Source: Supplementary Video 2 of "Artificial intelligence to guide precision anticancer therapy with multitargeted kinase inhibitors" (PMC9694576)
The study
The authors use a graph-based deep learning system, CancerOmicsNet, to predict how cancer cell lines respond to kinase inhibitors. They test selected drug and cell line pairs by live-cell imaging of breast, pancreatic and prostate cancer lines.

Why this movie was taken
It records one of the tested pairs. The cells are Panc 04.03, a human pancreatic adenocarcinoma line, treated with PP1, a Src-family kinase inhibitor, at 10 µM (the highest dose tested). Cells were transduced with the Incucyte Nuclight Red lentivirus, so nuclei are labelled red and can be counted; the red signal is overlaid on a grey transmitted-light image. Cells were seeded at 5000 per well in 384-well plates, left overnight, then given the drug and imaged with an IncuCyte S3 (10× objective). Single panel; the printed clock runs from 0 to 3 days, with frames about 2 h apart (estimated from the frame count). Printed field 1.75 × 1.29 mm; scale bar 400 µm. A separate movie shows the DMSO control.

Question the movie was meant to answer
How do the number and appearance of Panc 04.03 cells change, if at all, over three days in 10 µM PP1?

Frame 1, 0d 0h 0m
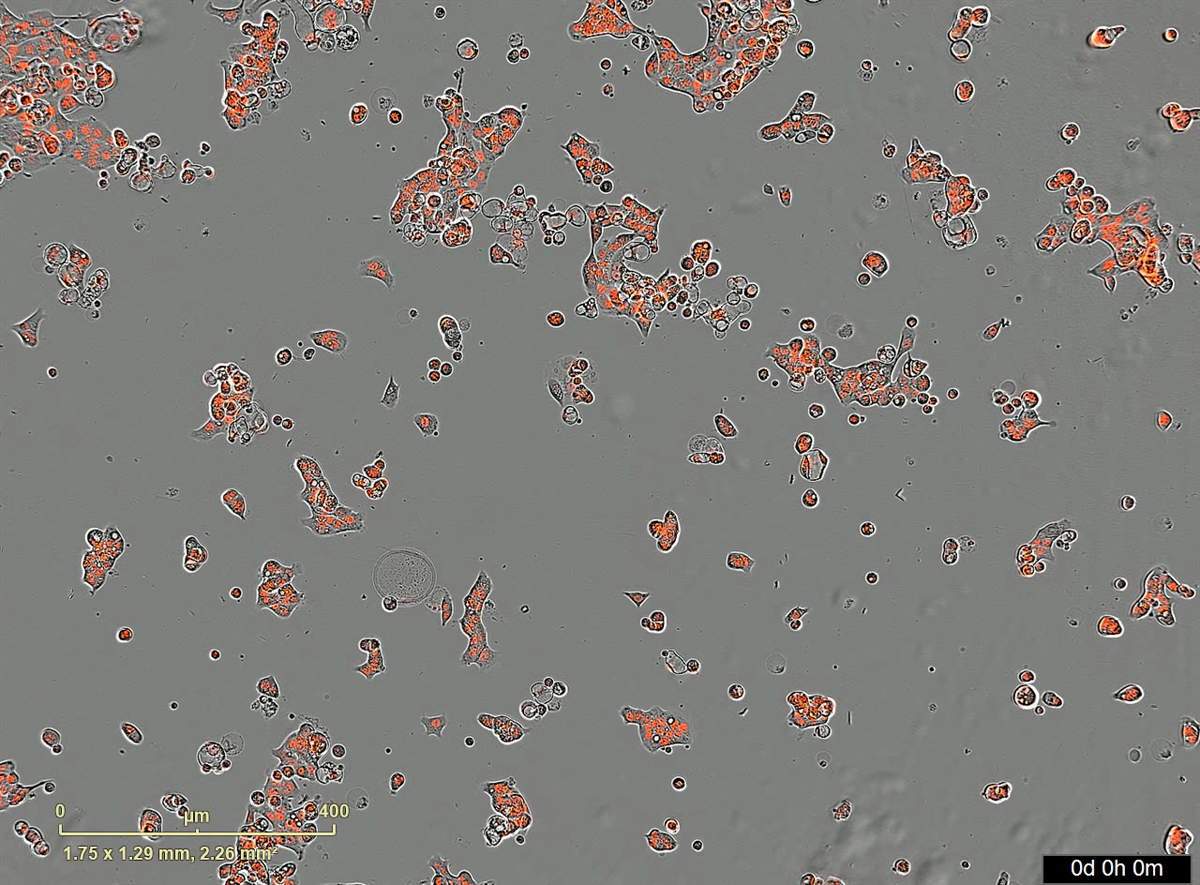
Panc 04.03 cells are pancreatic ductal carcinoma cells that keep an epithelial habit: they grip the substrate through integrin adhesions, hold each other through cell-cell junctions and grow as islands. In cells of this kind, Src-family kinases, working with FAK, turn over adhesions, drive protrusion, loosen cadherin junctions and feed growth and survival signals. PP1 blocks their ATP site, though at 10 µM it probably hits other kinases too. The experiment asks whether these cells still multiply, spread and survive without that input. The Nuclight label marks nuclei, so its count follows cell number.

At the start, after a night of attachment, the cells cover only a small part of the surface. Many have joined into flattened islands with several labelled nuclei packed together, and some islands and single cells extend pointed protrusions, so adhesion and spreading are under way. Many others are round and bright-edged, alone or sitting on island margins; these could be weakly attached, dividing or dying, and one frame cannot separate them. Some swollen, clear bodies among the clusters may be vacuolated or dying cells. Pale, granular, unlabelled remnants suggest some death already, probably from seeding. This mixed state is the baseline, too early to credit to PP1.

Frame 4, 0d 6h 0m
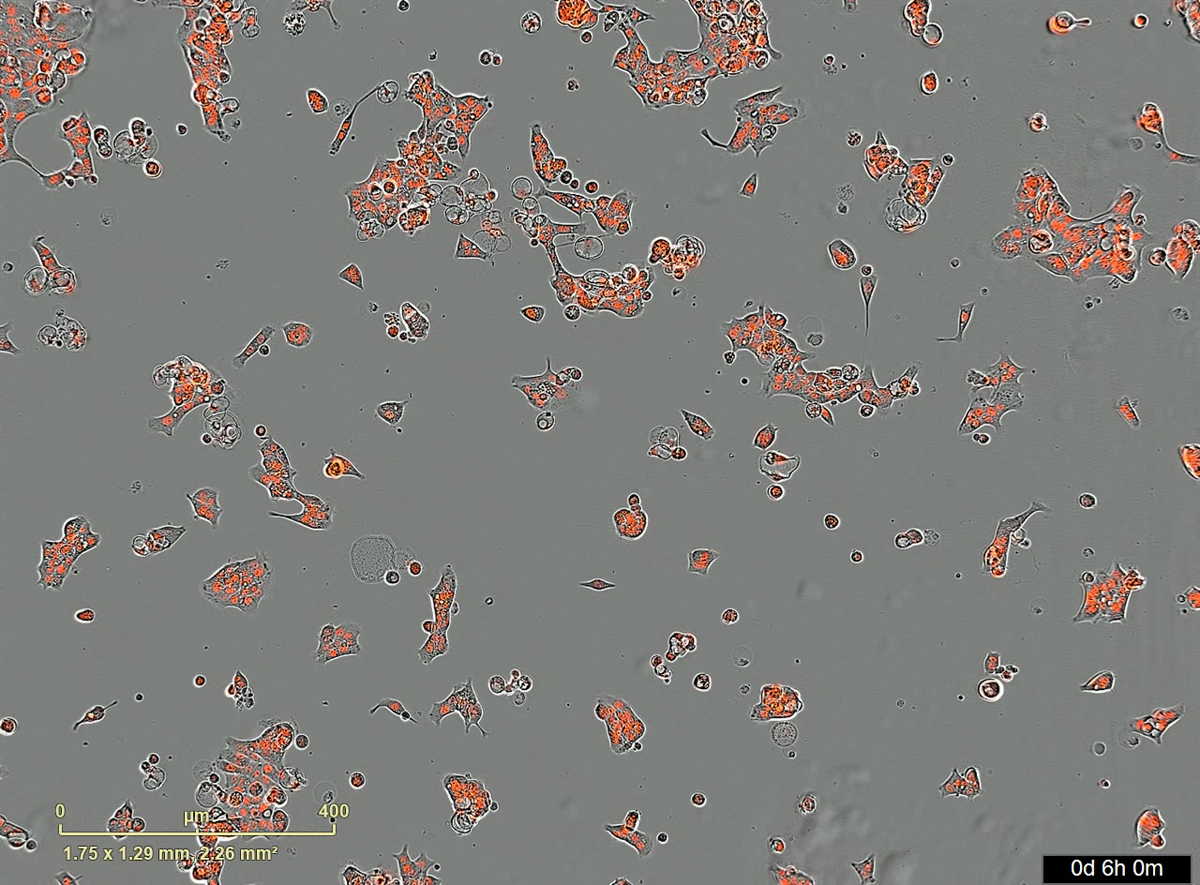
Over the first six hours the cells keep attaching, spreading and moving in PP1, so the inhibitor has not shut down adhesion or actin-driven protrusion. Small clumps of rounded cells flatten into angular islands with their nuclei spread apart. Some single cells elongate into spindles, probably as integrin adhesions mature and actin pushes the edge outward. Src-family kinases aid these steps but are often not essential, and inhibition may be incomplete.

The cells also pull on one another. One cell leaves an island, thinning its link by 4 h into a long tail that it still trails at 6 h. At the field's edge a large sheet opens a gap with smooth, arched borders, and a curved island draws out into a thin bridge. Actomyosin tension on junctions and adhesions would explain this. Slow rear release could reflect Src/FAK inhibition, but untreated cells also trail tails. Many round cells and swollen, clear bodies persist, and neither clear proliferation nor a wave of death is visible.

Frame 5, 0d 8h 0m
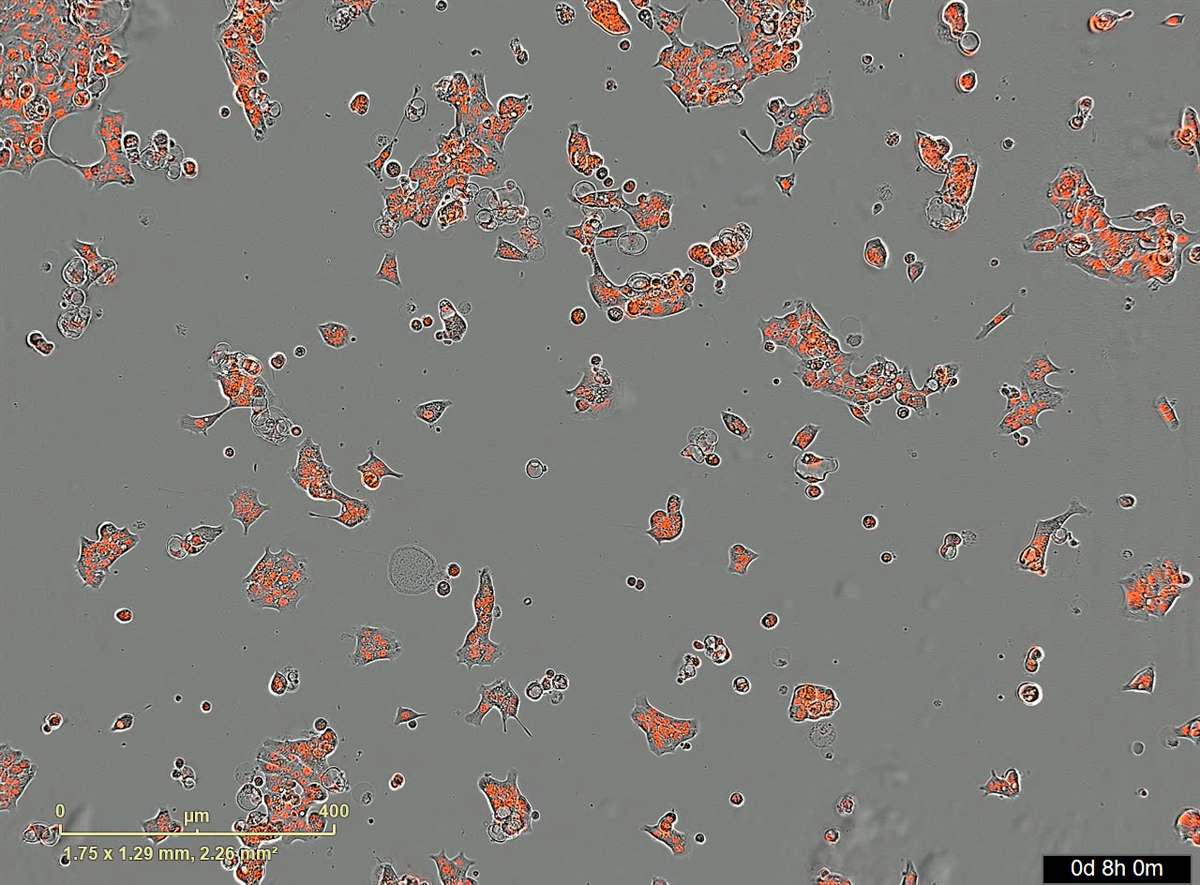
The attached cells are still remodelling their edges under PP1, and one cell now looks caught in division. A spindle cell in the lower centre, which carried a single labelled nucleus at 4 and 6 h, has given way at 8 h to two small round bodies pressed together, each with some label. Rounding and cleavage into equal halves fit cytokinesis best, though whether the halves separate cannot yet be known.

The cell trailing a tail from its island has drawn most of it in: its body is compact, still has one nucleus, and leaves only a faint thread toward the island. Its rear contacts probably released or ruptured under actomyosin pull, so slow release here was not a lasting block. A nearby spindle cell has lost its bent foot and straightened.

Islands keep spreading while holding together. In one large island, an arm cell has swung along the concave margin and points a thin process across it, while the lower border flattens. Several smaller islands broaden or gain pointed corners, probably where adhesions anchor the edge. Many isolated round cells and swollen bodies persist, without widespread death.

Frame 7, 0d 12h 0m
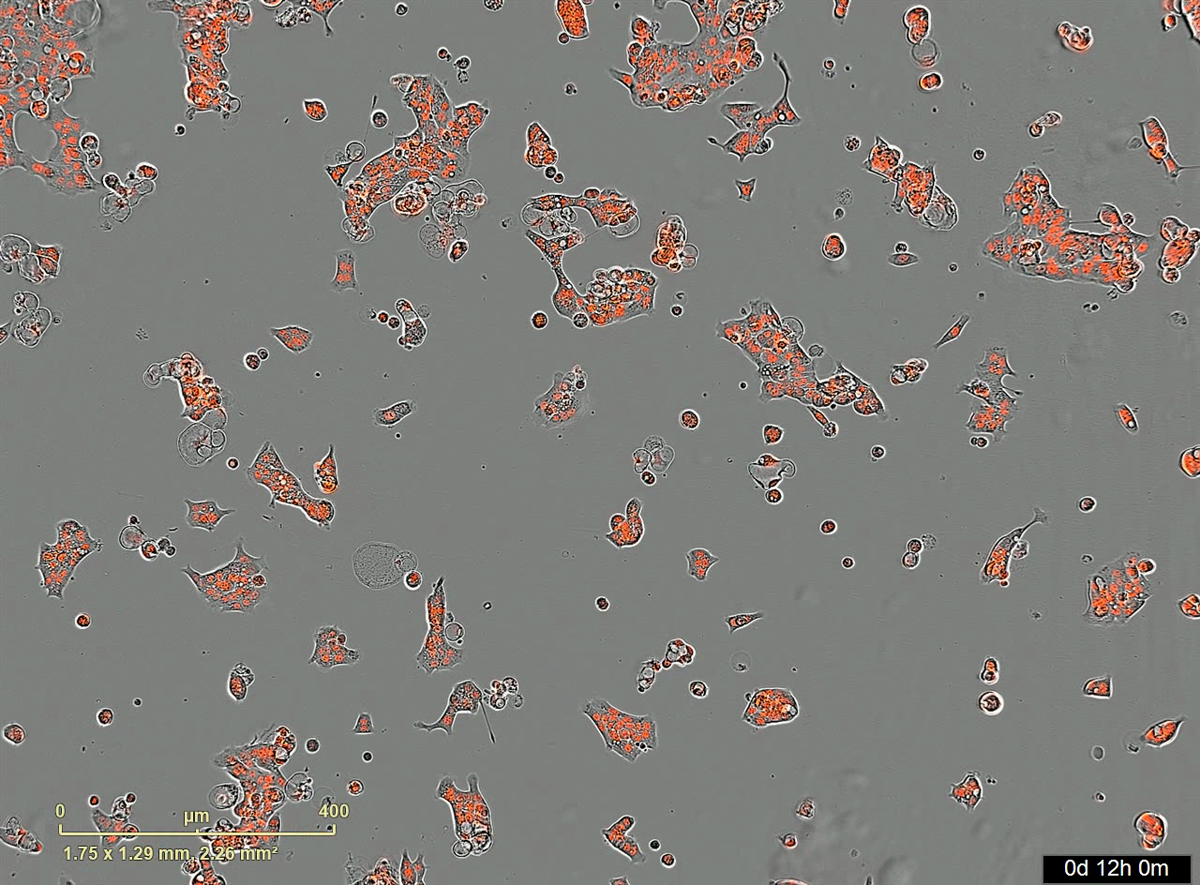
Panc 04.03 cells are still balancing adhesion against contraction, and the apparent division seen at 8 h does not complete. Its two halves are one round body again by 10 h, with label in two patches, and stay so at 12 h. Furrow regression, leaving one cell with two nuclei, would explain this better than a finished division; fragmentation followed by re-fusion is less likely.

Another isolated round cell, in the lower centre, becomes oval by 10 h and a spindle by 12 h. It had been tapered until 4 h, so it is re-spreading, and rounding here was reversible. An angular cell beside the former tail-bearing cell does the reverse, rounding up by 10 h without daughters.

Islands also reshape. A rounded cluster at one island's tip separates by 10 h, its junctions probably yielding to tension. Another island draws in its long leg, while a round-edged island becomes angular with two long corners. The arm over the large island's concave margin contracts into rounded bodies joined by a taut thread.

Cytoskeletal force thus persists under PP1, with no clear growth or mass death.

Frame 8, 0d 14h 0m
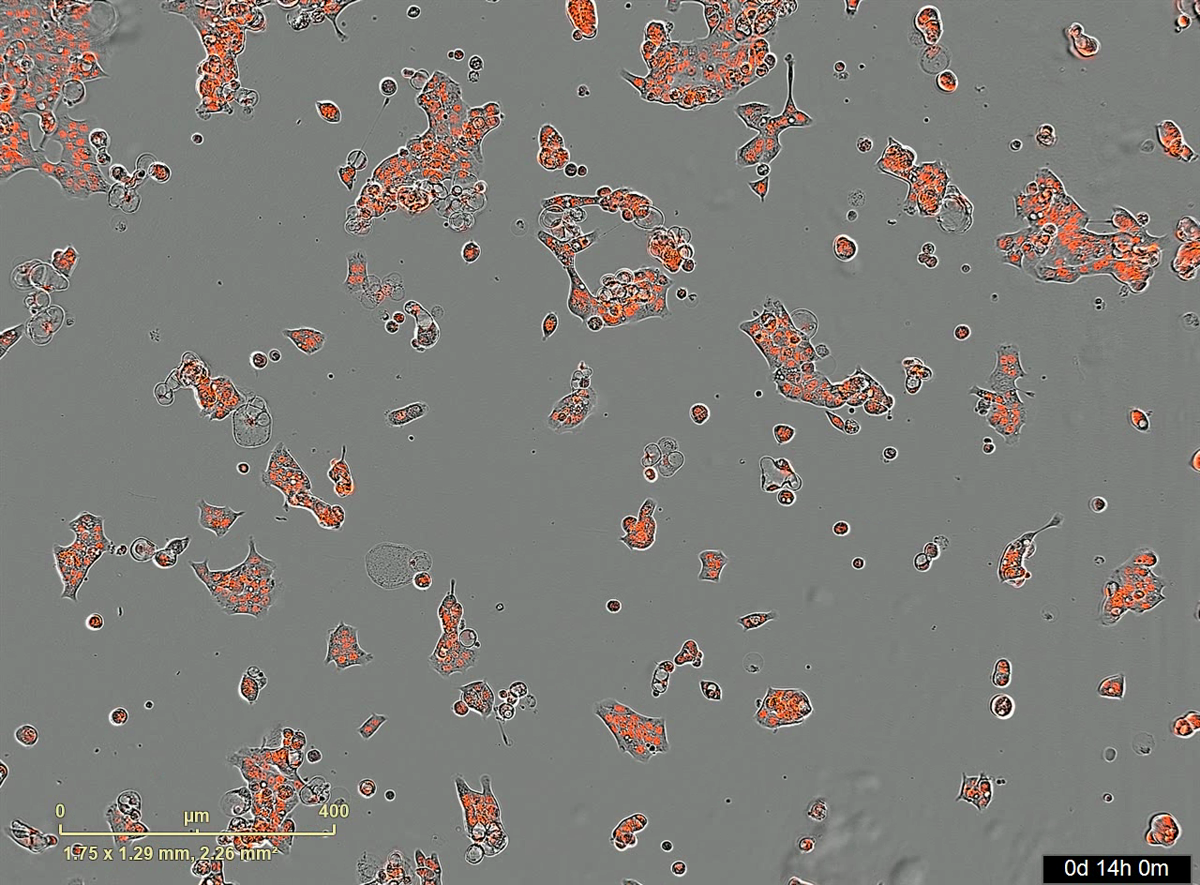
A second Panc 04.03 cell now appears to be dividing. The cell that had left its island was a spindle with one labelled nucleus at 12 h; at 14 h it is two rounded, touching halves that both carry label, with the small round companion that has sat beside it since 6 h making a trio. This fits cytokinesis, so PP1 has not stopped all cells from entering mitosis; whether the halves separate remains to be seen.

Other cells still cross between attached and rounded states. A round cell near the curved island becomes pointed and another in the lower centre turns angular, while an isolated spindle retracts both ends and rounds up, through either mitotic entry or adhesion loss.

The large edge sheet keeps closing its gap: an opening of about 3,300 square micrometres at 8 h and 2,000 at 12 h is split by an inward-growing strand into narrow slits. Collective protrusion and purse-string tension could both do this, so PP1 does not block sealing of the sheet. One island draws its long arm into a compact body, and the large island's lower border bows inward. A separate cluster now lies against the curved island, although contact alone does not prove junction formation.

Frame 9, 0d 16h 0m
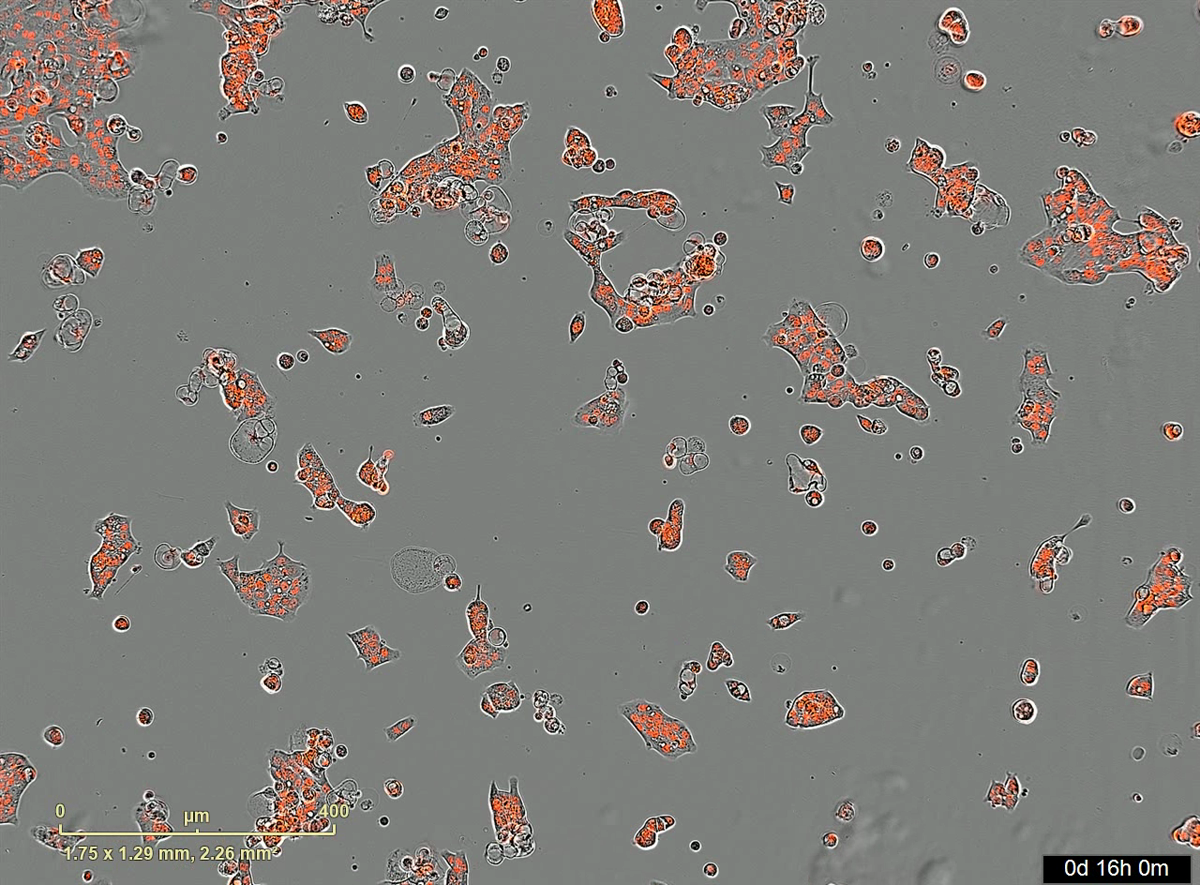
The second attempted division also fails to yield two cells: by 16 h the two touching halves are a single round, labelled cell, while the small companion has moved off to a nearby swollen body. Regression of the cleavage furrow is the likeliest reading, since no second labelled daughter lies nearby.

Spreading continues, most clearly inside islands. In the large island with the taut thread, the flat sheet on its outer side fills the notch between two lobes and ends in a broad, pointed corner, probably as actin protrusion advances between new adhesions. A two-lobed island loses the spurs at its waist and becomes a more continuous column, and a rounded clump beside a large swollen body flattens into a broader island. The gap in the edge sheet is now a narrow slit.

Single cells still move both ways: a round cell becomes tapered again, whereas a tapered cell rounds up and its nuclear label becomes more compact and intense, which fits cell-body contraction, mitotic entry or early death.

The field has shifted, so cells entering at its edge are not growth. No widespread loss appears.

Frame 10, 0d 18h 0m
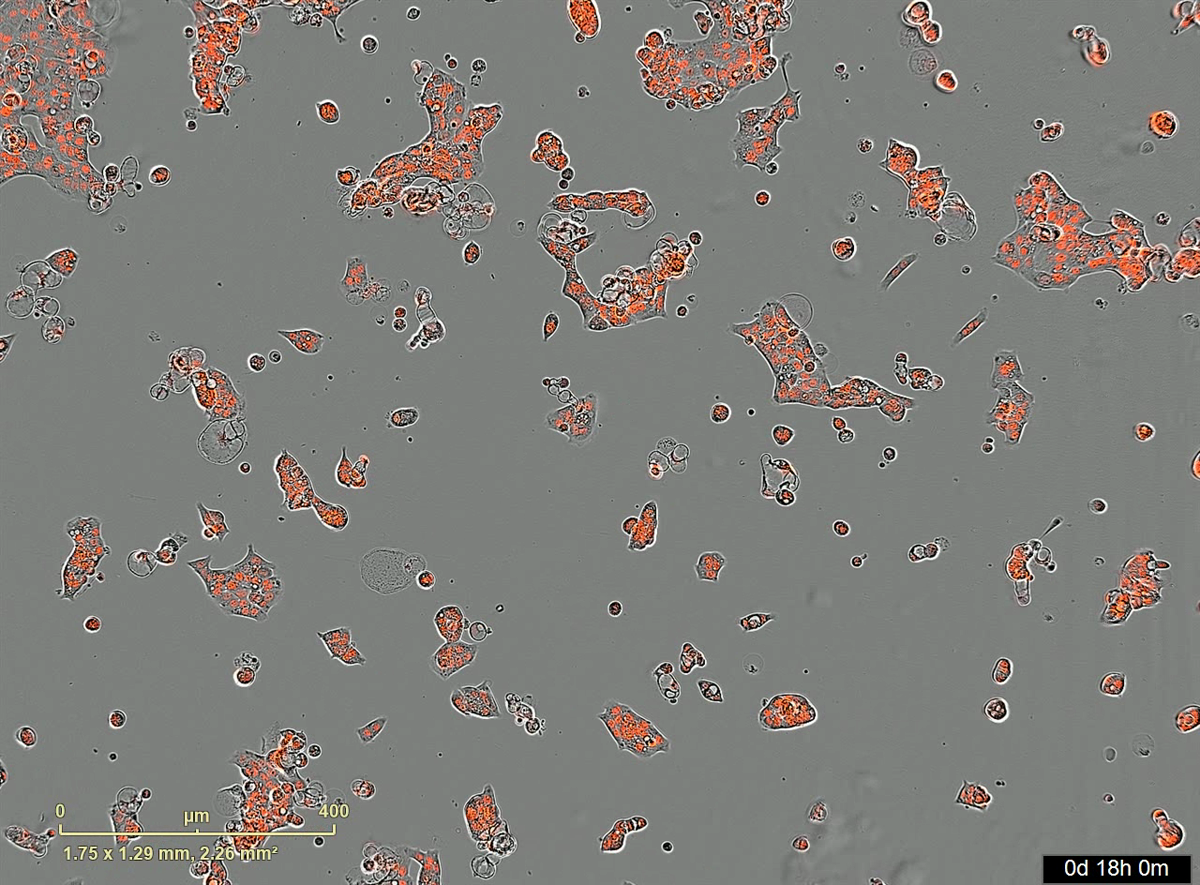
The cell whose cleavage reversed now spreads beside the large right-hand island as a long spindle, and it carries two separate labelled nuclei where it had one at 12 h. Nuclear division without completed cytokinesis explains this sequence well: PP1-treated cells can enter mitosis yet gain a nucleus rather than a neighbour. FAK-Src signalling helps time abscission in fibroblasts (PMC5058720), so inhibition could contribute, but one cell cannot prove it.

The isolated spindle that had rounded at 14 h also re-spreads into a second long spindle without shedding a daughter, so its rounding was reversible. Both probably polarise by assembling actin and adhesions at opposite ends. One rounded cell flattens and gains pointed corners.

Other cells pull in. An isolated angular cell rounds up, a central two-part island withdraws its long spike, and a two-horned island loses its horns, through reduced adhesion or stronger actomyosin contraction.

Island gains are uneven: rounded bodies at the tip of the elbow-shaped island flatten, while the two-lobed column narrows again at its waist. Neither net growth nor widespread death is evident.

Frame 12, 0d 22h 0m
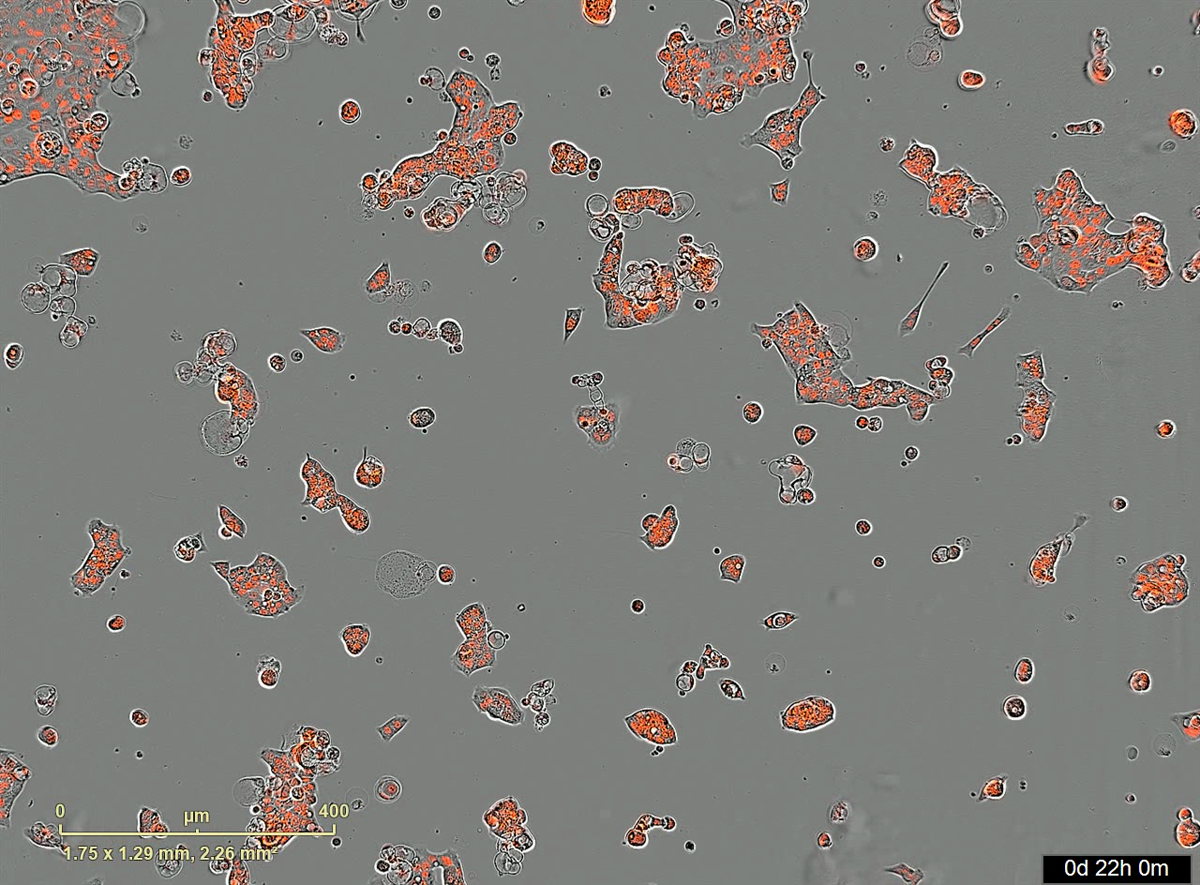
Panc 04.03 cells are still polarising under PP1, and the two spindle cells beside the large right-hand island show it best. Both lengthen past 100 micrometres. The one with two nuclei ends with its body at one end and a process tipped by a small foot, about 140 micrometres in all; the other, also holding at least two labelled nuclear bodies, has feet at both ends. Protrusion with a persistently anchored process would explain this; slow adhesion release from Src/FAK inhibition is possible. The small cell that had rounded below the upper island by 18 h is angular again, so rounding is reversible.

The edge sheet has sealed its gap, closed by 20 h, so collective spreading still works where cells are crowded.

Contraction dominates elsewhere. The large right-hand island parts from rounded neighbours at the field's edge, probably because weak junctions yielded to tension. The rod above the curved island shortens and thickens, and an angular island in the lower field becomes smooth and lens-shaped. A rounded cluster touches the elbow-shaped island's tip, so that enlargement is contact, not proliferation. Most cells remain, arguing against rapid mass killing.

